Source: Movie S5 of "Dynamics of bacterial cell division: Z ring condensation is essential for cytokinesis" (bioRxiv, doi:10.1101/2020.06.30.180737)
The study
The authors image division proteins in living Bacillus subtilis. FtsZ, a tubulin homolog, forms filaments that assemble into the Z ring at midcell. They change the levels of proteins that bind FtsZ, including EzrA, and examine FtsZ filaments and division.

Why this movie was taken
It views FtsZ filaments at high resolution while EzrA is overexpressed to different degrees. All cells express FtsZ-mNeonGreen (shown in grey; bright signal is FtsZ). Four panels: top left, control (strain bAB219); the others carry a second, xylose-inducible copy of ezrA, with 0.1 mM xylose (top right), 0.5 mM (bottom left) and 5 mM (bottom right). The figure legend gives 2 hours of xylose induction. The movie caption names the overexpression strain bGS157, the figure legend bGS263. Imaging is SIM-TIRF (structured illumination with total internal reflection), which shows only the part of the cell near the coverslip. One frame per second for 100 s, played at 30 frames per second. Scale bar 5 µm.

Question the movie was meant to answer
Does the amount of EzrA affect the FtsZ filaments, in their appearance, arrangement or movement, and if so how?

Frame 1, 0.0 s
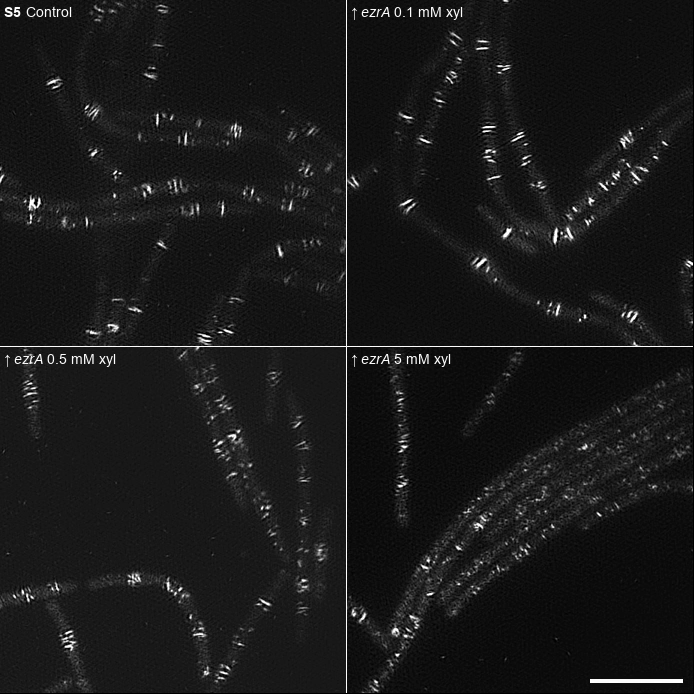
FtsZ, a tubulin-like GTPase, polymerises on the inner face of the membrane in these chained *Bacillus subtilis* cells. From other work, its short filaments treadmill around the circumference, adding subunits at one end and losing them at the other, and they condense at midcell into a Z ring that guides septal wall synthesis (PMC8079713). EzrA is a membrane-anchored FtsZ-binding protein known to restrain FtsZ assembly, yet it also joins the ring (PMC4113482). The experiment raises EzrA stepwise to ask what it does to filament assembly, arrangement and motion.

Two hours of induction precede this frame, so the cells already differ. In control cells, FtsZ-mNeonGreen forms bright strokes lying across the cell, many clustered into bands at intervals along the chains, as expected of assembling or mature rings. At 0.1 mM xylose the cells look much the same, with crisp transverse bands and little FtsZ between most of them, though one chain carries many short pieces along its length. At 0.5 mM bands persist, but in several cells small filaments are scattered along more of the length. At 5 mM most cells carry dim, punctate FtsZ along their whole length and only a few compact bands.

The strokes also shorten with dose: about 39, 37, 27 and 16% exceed 0.4 µm, from control to 5 mM. Among the brightest strokes the median falls from about 0.55 and 0.52 µm (control and 0.1 mM) to 0.37 and 0.34 µm, so dimness alone does not explain it. Excess EzrA therefore probably shortens filaments or their bundles as well as hindering their condensation, although uneven coverslip contact could still dim some cells. One frame cannot show treadmilling.

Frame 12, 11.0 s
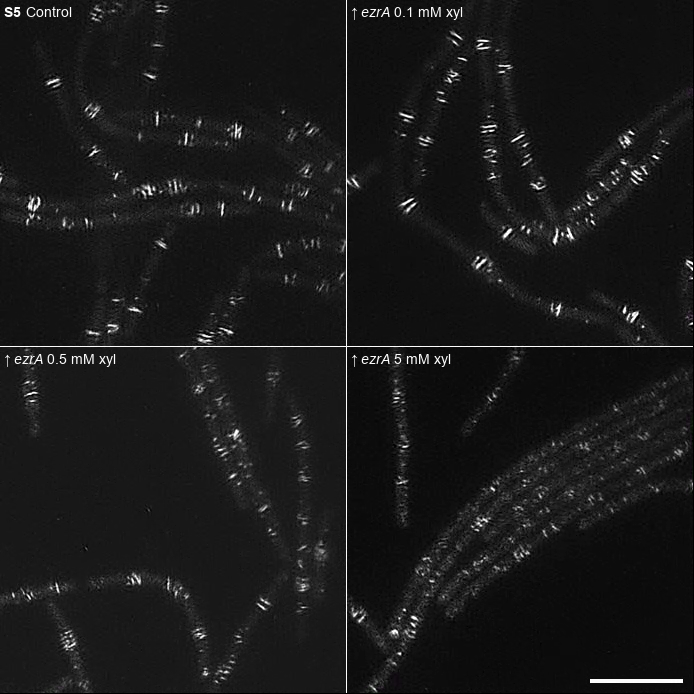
FtsZ filaments turn over within seconds while the bands they build stay put. In control and 0.1 mM cells nearly every band keeps its position along the chain over 11 s, but its members change: one control band gains transverse filaments, and a 0.1 mM band loses some of its several strokes. That fits treadmilling, which in mature *B. subtilis* rings has a median speed of about 27 nm/s (PMC8079713), or about 0.3 µm here. Where pieces are short enough to follow, at 0.1 mM and above, a few do slide across the cell at roughly 10-20 nm/s. In most control bands the strokes already span the visible width, so such sliding would be hidden.

At 0.5 mM the bands also hold, while scattered filaments between them rearrange and one bright cluster weakens. At 5 mM most small puncta in the bundled cells appear, fade or shift within a few seconds, yet a few loose clusters persist. FtsZ there still polymerises, so excess EzrA has not abolished assembly; it probably favours short-lived filaments that rarely gather into bands. The faintest puncta are close to reconstruction noise, so their lifetimes are uncertain.

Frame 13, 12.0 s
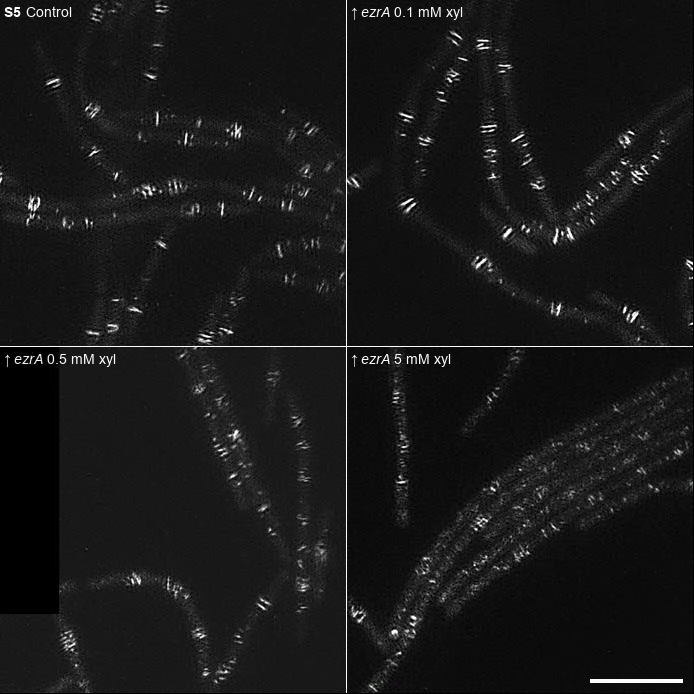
FtsZ does not visibly reorganise at any EzrA level over this one second. Bands in control and 0.1 mM cells keep their places and nearly all their transverse filaments. At 0.5 mM the paired filaments of compact bands and the scattered filaments between bands also persist. The abrupt loss of FtsZ from one whole cell and part of a chain in that panel is not disassembly: a rectangular block of image data is missing there.

This stability is what treadmilling predicts at so short an interval, since a filament end advancing about 30 nm, the rate known from other work, would move less than SIM can resolve. At 5 mM the brighter clusters in the bundled cells survive too, while many faint puncta between them differ slightly. Those differences are no larger than frame-to-frame flicker, so they do not show that excess EzrA shortens filament lifetime.

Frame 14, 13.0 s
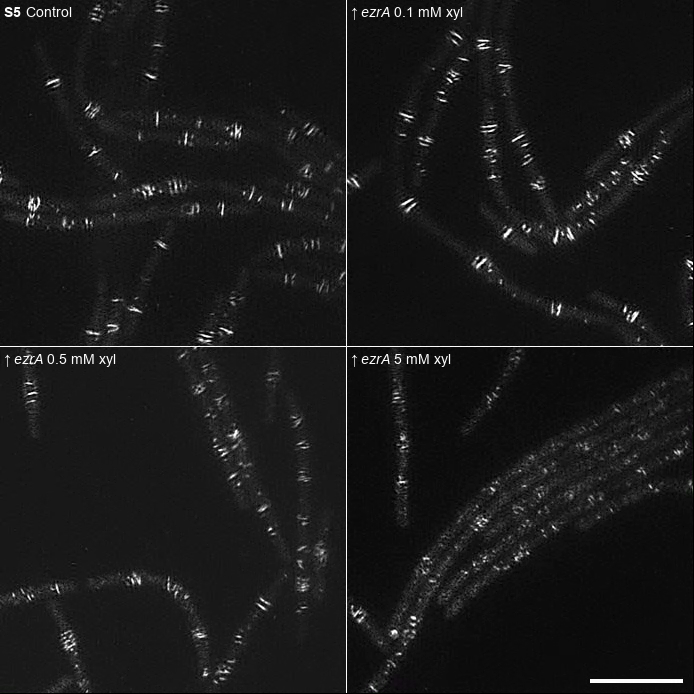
FtsZ again shows no resolvable reorganisation over one second at any EzrA level. In control and 0.1 mM cells the same transverse filaments sit in the same bands. The 0.5 mM cells blanked in the last frame are back with fully formed FtsZ assemblies, which confirms that their disappearance was missing data, since bands could not plausibly be rebuilt within a second.

Those cells show how FtsZ is arranged at intermediate EzrA: one carries several roughly parallel filaments spread along a stretch near its free end, and the chain segment has a compact band plus a looser cluster nearby. Such spread could be a ring still condensing, or EzrA hindering condensation. Between that segment and the next, even the diffuse FtsZ signal drops out, probably where cell ends meet and curve away from the coverslip. At 5 mM the brighter clusters mostly persist, and changes among faint puncta remain within flicker.

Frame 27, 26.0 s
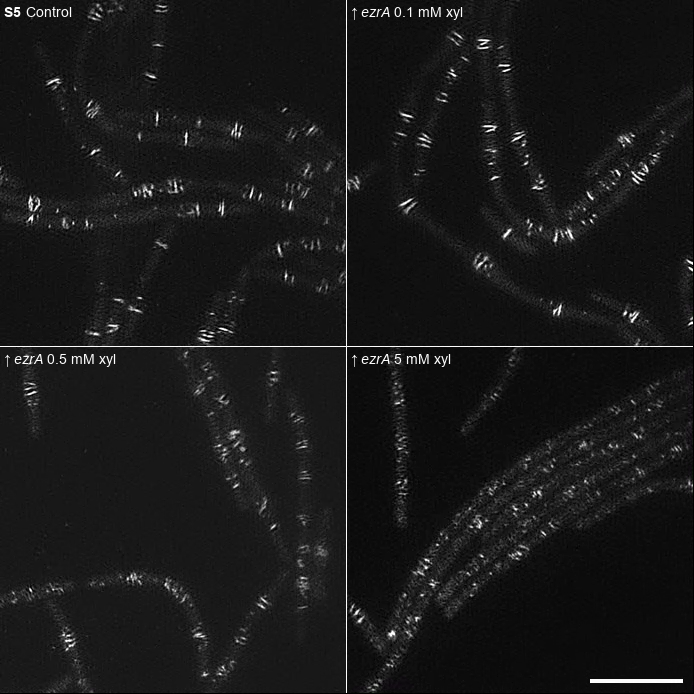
FtsZ keeps exchanging filaments inside lasting assemblies, and 13 s is long enough to see the membership change. In control and 0.1 mM cells almost every band holds its place, yet one control band now has several closely spaced filaments where there were few, and a 0.1 mM band has lost one of its two main strokes. Treadmilling with continual nucleation and loss probably explains this.

At 0.5 mM a bright cluster in the paired chains dims while a neighbouring cell's band strengthens, so its FtsZ is redistributing without a general loss of bands. At 5 mM small puncta are largely replaced, but loose clusters in the bundle survive in altered form, and a new one gathers deep in the bundle from about 17 s, is clear by 23 s and remains at 26 s. Excess EzrA therefore still permits local clustering, just rarely tight bands. The whole bundle brightened at about 20-24 s and then fell back, so part of that cluster's rise may be optical, but it outlasts the brightening.

The FtsZ gap in the 0.5 mM chain stays dark, at a level well below the diffuse FtsZ on either side, which fits my reading that two cell ends meet there.

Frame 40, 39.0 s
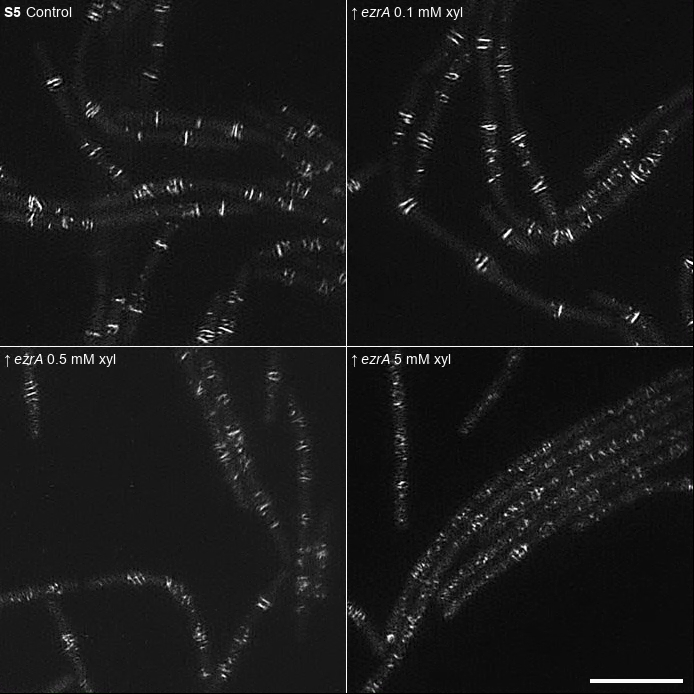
FtsZ continues to swap filaments within fixed bands, and at high EzrA a loose cluster can even strengthen as its contents change. In control and 0.1 mM cells the bands stay in place. One control cell gains extra transverse filaments beside an existing one, while two 0.1 mM bands now show fewer, cleaner strokes. Treadmilling with nucleation and loss probably explains both; these could be rings tightening, but 13 s is too short to separate condensation from ordinary turnover.

At 0.5 mM compact bands coexist with spread filaments, with no net shift toward either. At 5 mM one cluster at the edge of the bundle gains roughly a third in bright FtsZ and is at its strongest by 39 s, while another deeper in the bundle weakens and puncta around both are replaced. The bundle as a whole hardly changes between 26 and 39 s, so these opposite changes are local. Excess EzrA therefore does not block gathering of filaments, but probably makes it less stable from site to site. Neither cluster becomes a sharp, control-like band.

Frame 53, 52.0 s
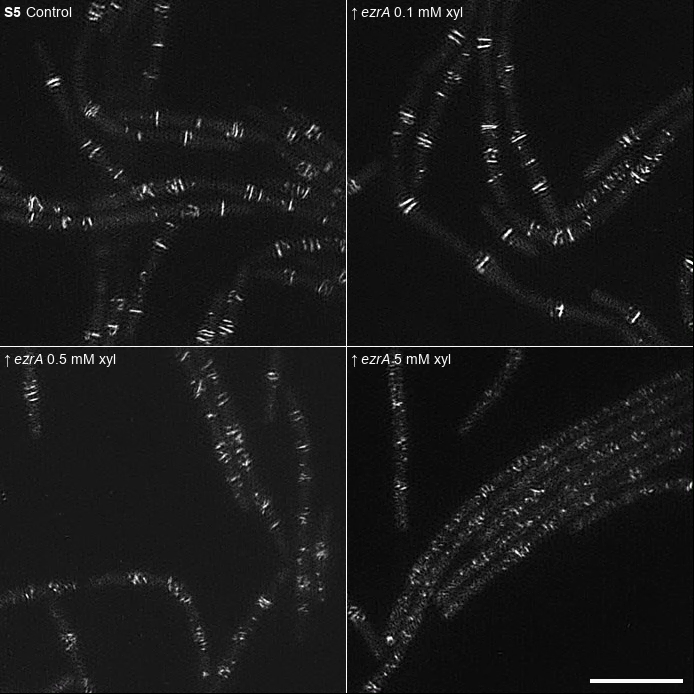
At 5 mM, excess EzrA lets FtsZ gather, but clusters keep losing and gaining filaments. The cluster at the edge of the bundle, the most persistent so far, declines gradually after about 39 s: by 52 s it has lost about a fifth of its bright FtsZ and consists of a few strokes. The lower band in the separate cell strengthens until about 45 s as this happens, and the rest of the bundle does not dim, so the loss is local. Farther along the same bundle edge, about 2 µm away, scattered FtsZ starts to gather into a new small cluster from about 46 s. Filaments are probably disassembling faster than they are captured at one site and slower at the other, although small changes in coverslip contact remain possible. The band in the separate cell shows that compact assembly is still possible at this dose.

Bands in control and 0.1 mM cells keep their positions while exchanging filaments: one 0.1 mM band gains a second bright stroke and a control band fades to weaker strokes. At 0.5 mM, the dense patch in the paired chains resolves into more separate transverse filaments, without becoming one tight ring. A band in the lower side chain is now clearly weaker than at the start, but its neighbour along the lower chain dims too, so bleaching or changing coverslip contact may contribute.

The gap in the 0.5 mM chain has stayed dark, so a cell junction remains plausible.

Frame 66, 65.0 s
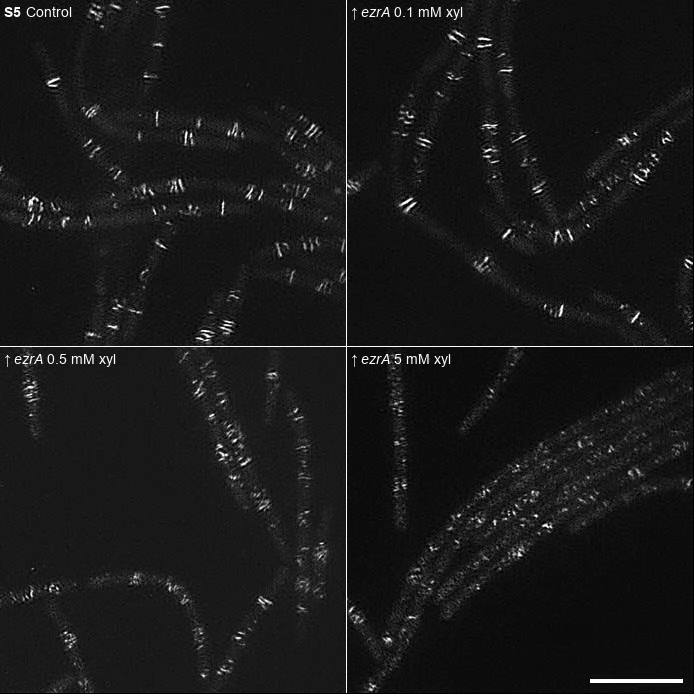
At 5 mM, excess EzrA leaves FtsZ able to rebuild a cluster at a site where one has just weakened. The edge-of-bundle cluster reaches its weakest and most spread state at about 57-60 s, with roughly half its peak bright FtsZ, then gathers again and is clearly brighter by 65 s. The whole bundle also sharpens somewhat after 60 s, so part of that rise is optical, but the cluster gains more than its surroundings do. The thinning and regathering thus take some 25 s, and the site never empties. Remaining filaments or their membrane partners probably favour renewed capture there. Even so, the cluster does not sharpen into a control-like band. About 2 µm along the bundle edge, the second cluster condenses into a compact, bright spot by 58-65 s. It forms while the rest of the bundle is at its dimmest, so it is not an optical effect.

At 0.1 mM, one band breaks from two strong strokes into several short pieces without moving, so fluctuating membership is not confined to high EzrA. A control band gains a second stroke. At 0.5 mM, filaments in the paired chains rearrange within the same dense patch but do not condense.

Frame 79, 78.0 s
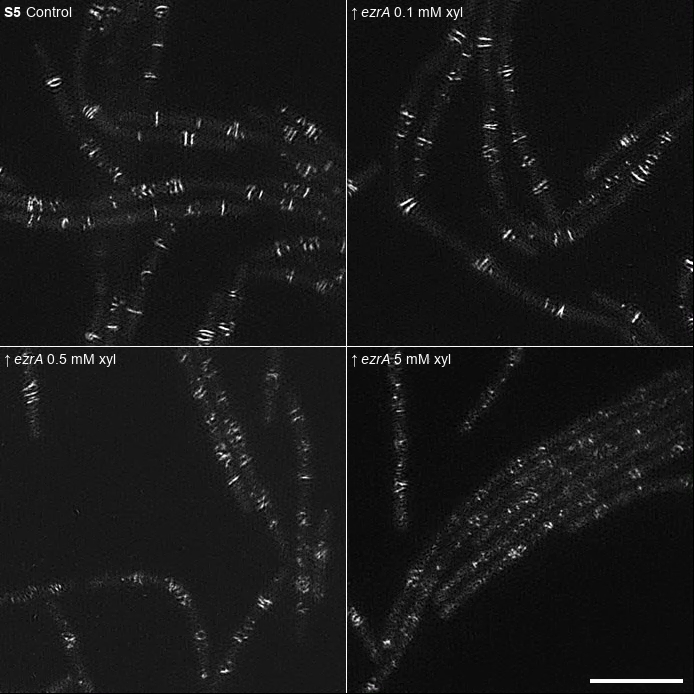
At 5 mM, excess EzrA still lets FtsZ hold clusters for tens of seconds. The edge-of-bundle group stays bright at the same site through these 13 s, changing its internal strokes, while many puncta elsewhere in the bundle are replaced or fade. It is still ragged, so retention without tight alignment is the best description. The newer compact cluster farther along the bundle edge also persists. In the separate cell, FtsZ concentrates from about 72 s at its lower band site, against the slight dimming of the panel. That site, about 2.4 µm from the cell's free end, has held FtsZ since the first frame, so filaments are being gathered at an existing assembly and not at a new place.

At 0.5 mM, one short chain's scattered pieces give way to a few stronger parallel strokes, and a new transverse filament appears in the long chain, while the dense patch in the paired chains stays spread out. In control cells, the band that gained a second stroke now shows two bright parallel strokes across the cell. Treadmilling plus lateral association probably produces such alignment, but bands have fluctuated before, so this is not proof of lasting condensation.

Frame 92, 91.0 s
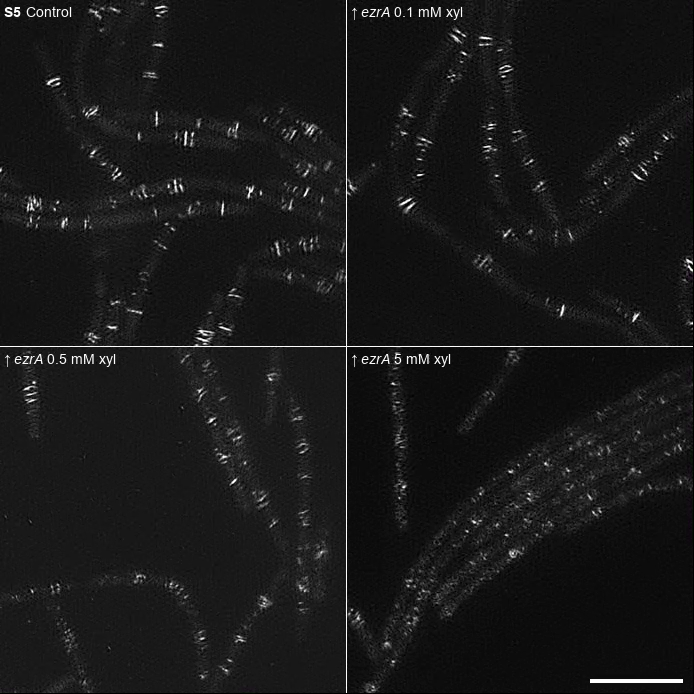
At 5 mM, excess EzrA lets FtsZ gather, but individual clusters come and go. The second cluster on the bundle edge, compact from about 58 s, breaks up after about 80 s and is gone by 91 s. It fades while the bundle as a whole brightens at 84-87 s, so this loss of about half a minute's assembly is real. The older edge cluster does the opposite: it draws in from a ragged group to one compact spot that is brightest at about 85-88 s. A looser group deeper in the bundle disperses. In the separate cell, the lower band stays bright until about 87 s and then weakens, but it remains distinct at its old site. The whole bundle dims after about 88 s, so changes in the last few seconds are partly optical.

At 0.5 mM, the dense patch in the paired chains thins into fewer, separated clusters, and the long chain gains a compact band, while the band in the lower side chain, weakening for most of the movie, breaks into weak pieces. FtsZ is therefore redistributing, without uniform condensation.

In control cells, the pair of parallel strokes keeps its place and gains flanking filaments, so an aligned band can go on recruiting. One 0.1 mM band narrows to a single stroke, probably through ordinary turnover.

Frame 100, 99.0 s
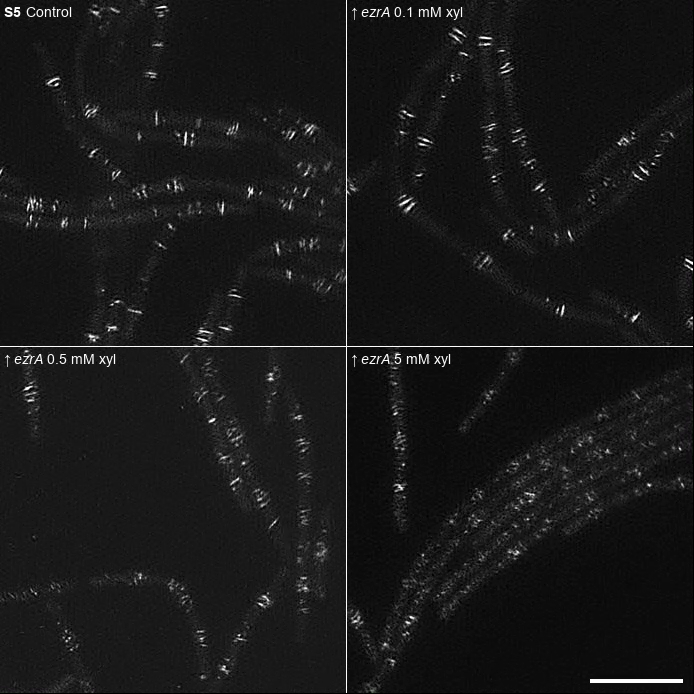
At 5 mM, FtsZ keeps regathering at old sites in cells flooded with EzrA. In the separate cell, the lower band that had weakened by about 91 s brightens again and is strong at the end, although the panel as a whole hardly brightens. It has fluctuated at this one place since the start. Deeper in the bundle, scattered puncta give way to a ragged cluster over the last few seconds, while the edge-of-bundle cluster loosens. Local nucleation and capture of filaments therefore continue, probably with too little lateral cohesion to make a tight ring.

At 0.5 mM, the lower side chain's weak pieces draw closer together, but that band remains far weaker than at the start. At 0.1 mM, one band gains several strokes and the single-stroke band becomes a pair; one control band dims in place.

Over 99 s, the consistent dose effect is on stroke length and arrangement: long strokes in ordered bands at low EzrA, mostly short, scattered, dim puncta at 5 mM. Band sites also last less well: a typical site stays above half its own peak for about 84% of the time in control, 62% at 0.1 mM, 57% at 0.5 mM and 29% at 5 mM. Short pieces slide across the cells at roughly 10-20 nm/s at every dose, so treadmilling probably continues, but the tracks are too few and too slow-biased to compare speeds. One field per dose is limited evidence.

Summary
FtsZ forms short filaments on the inner membrane of *B. subtilis*. From other work, they treadmill around the cell and condense into a Z ring (PMC8079713), while EzrA, an FtsZ-binding membrane protein, restrains their assembly (PMC4113482). EzrA induction came before 0 s, so the movie compares cells already adapted to different inducer doses. Control and 0.1 mM cells keep most bands in place for 99 s, but the filaments within them change over 10-15 s, which fits treadmilling and turnover. At 0.5 mM, compact bands coexist with scattered filaments; some sites gain FtsZ while a band in the lower side chain weakens for most of the movie. At 5 mM, most FtsZ is in short, dim puncta along the cells, yet it still polymerises and gathers. One cluster at the edge of the bundle lasts all 99 s, strongest near 39 s, weakest near 57-60 s, and strong again by about 66-72 s. A second one about 2 µm away forms from about 46 s, is compact at 58-78 s and is gone by 91 s. Excess EzrA probably shortens filaments and weakens lasting lateral association more than it blocks assembly. Bright FtsZ signal falls by nearly half at 0.1 mM and by over a third at 5 mM but not in control, and the 5 mM bundle brightens and dims as a whole, which limits comparisons of brightness.

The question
The movie answers partly. FtsZ's appearance and arrangement change with xylose dose: 0.1 mM resembles control, 0.5 mM is intermediate, and at 5 mM most cells have dim, scattered FtsZ and few ordered bands. Stroke length follows: 37, 35, 23 and 15% of strokes exceed 0.4 µm from control to 5 mM, and the brightest strokes have median lengths of 0.52, 0.51, 0.35 and 0.28 µm. The contrast holds from 0 to 99 s, so it is not a momentary state. Assemblies also persist less as dose rises: a typical site stays above half its own peak for 84, 62, 57 and 29% of the time, although dimmer signal exaggerates this. As for movement, short pieces slide across the cell at roughly 10-20 nm/s at every dose, so treadmilling probably continues even at 5 mM. Whether EzrA changes its speed is not settled, because long control strokes hide sliding and fast or brief tracks are missed; that needs TIRF kymographs or single-molecule tracking. There is one field per dose, EzrA itself is not visible, and the control has no xylose-matched counterpart, so the dose dependence is suggestive.

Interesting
1. At 5 mM two clusters on the bundle edge behave differently: one thins to about half and regathers at the same site (39-66 s), the other assembles and disperses within about 45 s. Membrane anchors or residual filaments may mark the lasting site. Moderate confidence in the events, since part of the first is a bundle-wide brightness swing, and low in the cause. Image FtsA, SepF or EzrA alongside FtsZ, with longer movies.

2. Cells at 5 mM differ: one outside the main bundle keeps band sites at fixed places throughout, while most bundled cells have puncta. Its brightest strokes are nearly as short as those in the bundle (about 0.29 against 0.27 µm), so short filaments can still collect at a site. EzrA level or cell-cycle stage may vary between cells. The contrast is fairly clear, but uneven coverslip contact could contribute. Measure tagged EzrA and FtsZ in each cell.

3. One 0.1 mM chain carries many short filaments along its length beside a dense band; they are sparser by 78-99 s while the band persists. This could be a ring condensing, even with little EzrA induction. Low confidence, because that side of the panel loses about half its bright signal over the movie, so bleaching or focus could also thin them. Follow such cells through constriction with a membrane or septum marker, comparing control cells.

